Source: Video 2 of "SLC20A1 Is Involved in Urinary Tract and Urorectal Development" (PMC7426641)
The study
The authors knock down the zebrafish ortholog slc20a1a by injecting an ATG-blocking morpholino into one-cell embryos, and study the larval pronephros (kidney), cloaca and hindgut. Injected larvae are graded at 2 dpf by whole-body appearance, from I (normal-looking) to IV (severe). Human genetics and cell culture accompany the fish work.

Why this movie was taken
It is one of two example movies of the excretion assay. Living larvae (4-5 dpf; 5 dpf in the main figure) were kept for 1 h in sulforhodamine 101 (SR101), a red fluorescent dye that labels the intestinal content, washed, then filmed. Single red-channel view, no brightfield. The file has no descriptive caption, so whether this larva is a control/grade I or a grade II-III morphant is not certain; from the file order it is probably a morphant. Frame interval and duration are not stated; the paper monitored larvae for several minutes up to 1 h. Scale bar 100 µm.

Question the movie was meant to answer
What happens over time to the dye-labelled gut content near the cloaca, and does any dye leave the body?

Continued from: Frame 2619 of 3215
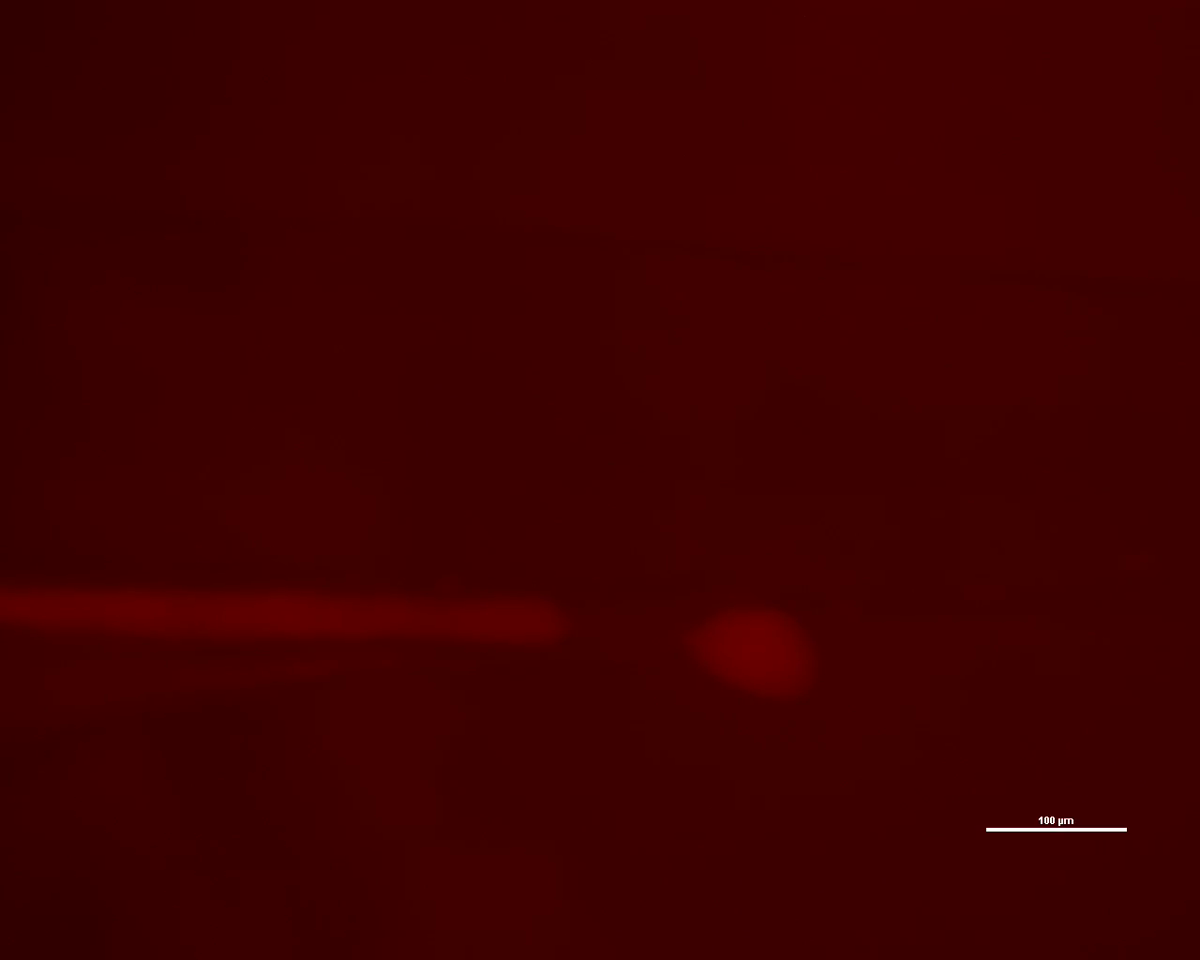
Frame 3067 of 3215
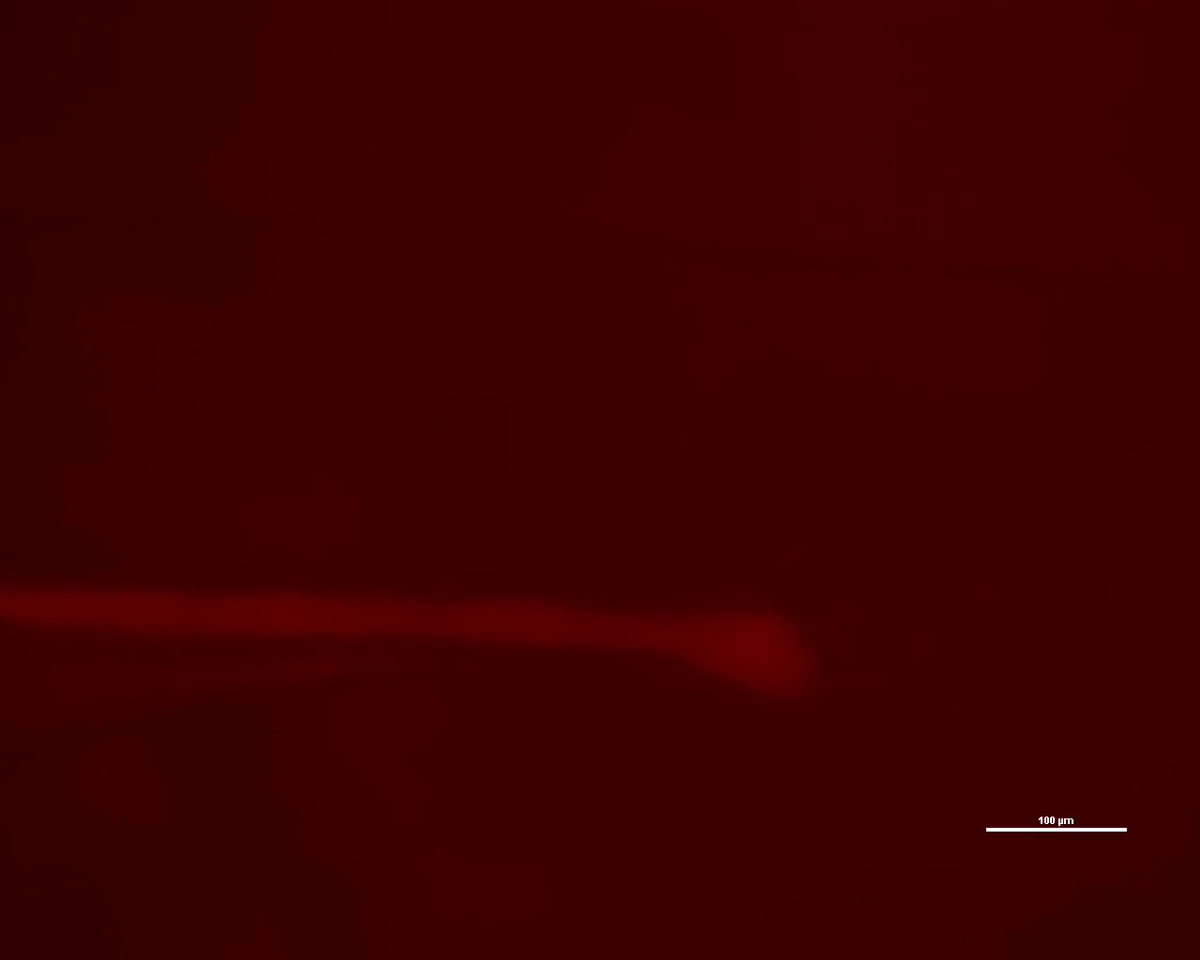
The hindgut has reopened the closed segment, rejoining the upstream column and the terminal pouch for a second time. Both ends of the SR101 signal first draw out into short points around frame 2694. A faint thread then bridges the gap by frame 2768, becomes a clear neck by 2843, and widens to about 25 µm by 3067. Repeated closure and recovery at the same place strengthens the case for active smooth-muscle tone that comes and goes, though two openings cannot establish a regular rhythm and upstream pressure may help part the walls.

The pouch loses its rounded upstream shoulder and becomes a funnel, so some of its content probably spread back into the neck while the column supplied the rest. There is no sign of a bolus distending it.

The pouch's anal end stays in place with no dye beyond. Visible release has now failed to follow two openings, so upstream access is not what limits emptying; a malformed outlet and one that is merely closed still look the same.

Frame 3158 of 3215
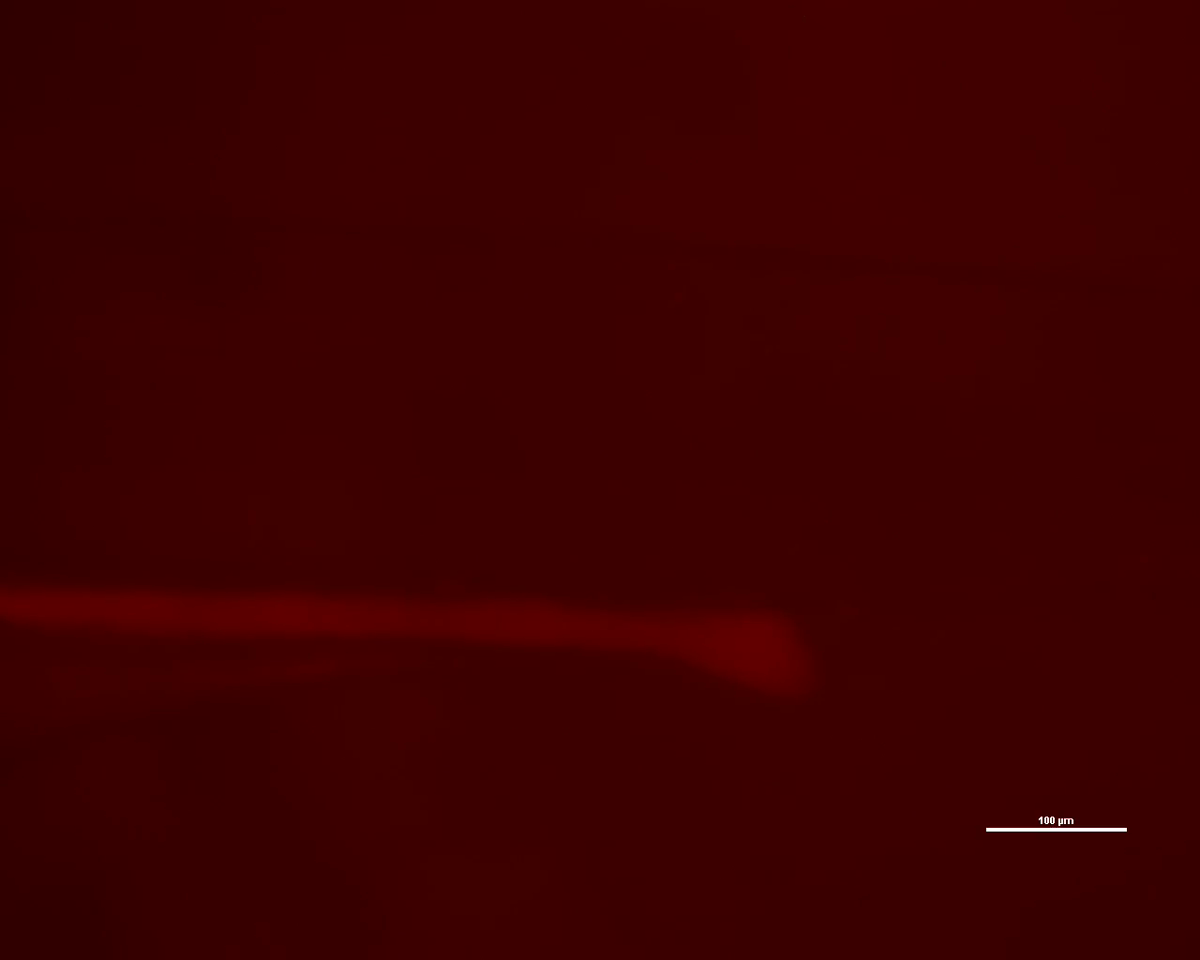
The hindgut continues to relax at the entrance to the terminal pouch, a slower continuation of the second reopening. The SR101 neck broadens only by a couple of micrometres, to about 25 µm, and the pouch's upstream shoulder slopes more gently into it, so the column and pouch now form an almost even tube ending in a shallow funnel. The pouch dims a little more than the column while the neck brightens slightly, so some pouch content probably spreads back into the taper as wall tone falls, though the unlabelled wall hides whether relaxation or upstream pressure leads.

The pouch's width hardly changes, and its anal end stays blunt and in place with no dye beyond it. Near the end of the movie, then, this larva has shown reversible closure and repeated mixing of its gut content but no visible excretion. The study's other example larva, filmed for a similar number of frames, releases three dye plumes from its outlet, so this assay can show expulsion when it happens. The difference would fit an outlet defect if this is a slc20a1a morphant, but one larva with an outlet that stayed shut, or had not yet opened, would look the same while identity and filming time are unknown.

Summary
The larval hindgut is a muscle-wrapped epithelial tube that moves content anally and should empty it through a terminal outlet. SR101 marks the content, so the wall's behaviour is inferred. Times are frame numbers because the interval is unknown, and the file refreshes its detail only about every 75 frames, so they are good to roughly that step.

At frame 1 a neck joined the pouch to an upstream gap in the dye. That neck emptied by about 148 as the dye-poor zone shifted anally, isolating the pouch. The segment partly refilled by 890, and its closed zone moved anally again by 1345. It first opened fully between about 1480 and 1751, when column and pouch became broadly continuous. The narrowest point moved orally by 2164, the passage closed again by 2316, and it reopened between about 2694 and 2843. It stayed open to 3158.

Slow smooth-muscle contraction and relaxation probably drove these changes, with upstream pressure possibly helping. Signal in view rose at the openings and fell at the closures without filling the pouch, so content probably moved back and forth with gut farther upstream. The pouch's anal end stayed in place within a few micrometres.

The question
The hindgut redistributes its content near the cloaca, alternately isolating the pouch (442, 2619) and rejoining it to the column (1751, 3158). No dye visibly leaves the body: no plume or expelled bolus appears beyond the pouch at any time, even when upstream access is open.

The paper's other example movie supplies the contrast. Over a similar number of frames that larva's gut end pushes dye outward and releases three fading plumes, starting near its frames 1000, 1820 and 2950, which the same measurement detects easily. Here the area beyond the pouch shows nothing comparable and only darkens with the rest of the field. A review from the field describes slc20a1a knockdown as leaving regular peristalsis but an apparently impaired cloacal opening, with a dilated hindgut and cloaca (PMC10050536), and this larva fits that picture.

The movie therefore answers the question mostly: redistribution is clear and bulk expulsion is absent, but a small or rapidly diluted leak could escape. The pouch dims more than the column (by about 40% against 20% in peak brightness), which may reflect mixing, flattening or faster bleaching of trapped dye, and cannot count as release. The identity of both larvae, their ages and the filming times are unknown, and the cloaca is said to open only at about 120 hpf (PMC10050536), so failed excretion cannot be firmly attributed to slc20a1a loss.

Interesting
1. Every closed phase includes the same stretch about 120-145 µm upstream of the pouch's end, and open necks are usually narrowest there or slightly closer to the pouch. This could be a functional valve separate from the anal outlet. The recurrence is clear, but a valve is only moderately likely after so few cycles. Brightfield or smooth-muscle reporter imaging, with calcium imaging of muscle and enteric neurons, would test it.

2. The anal end of the pouch stays fixed while its oral shoulder reshapes repeatedly. The pouch also flattens whenever the neck opens and is widest, about 60-65 µm, when isolated. In the other larva the end of the bright column moves back and forth and a thin dye thread links it to the plume, so a collapsed canal normally lies beyond the last dye. Here that canal may be contracted, unopened or malformed. Smooth-muscle relaxants, gentle dye injection into the lumen and sections through the cloaca could separate these possibilities.

3. A faint SR101 line runs beside the upstream gut, converges toward it and fades roughly 290 µm before the pouch's end, without sharing its cycles. It lies on the side toward which the terminal pouch bends, probably ventral, next to a dark edge. The end of the yolk extension or the ventral body wall is therefore likelier than a pronephric duct, which would be expected dorsal to the gut here; confidence is moderate. A pronephric reporter line and optical sectioning would identify it.

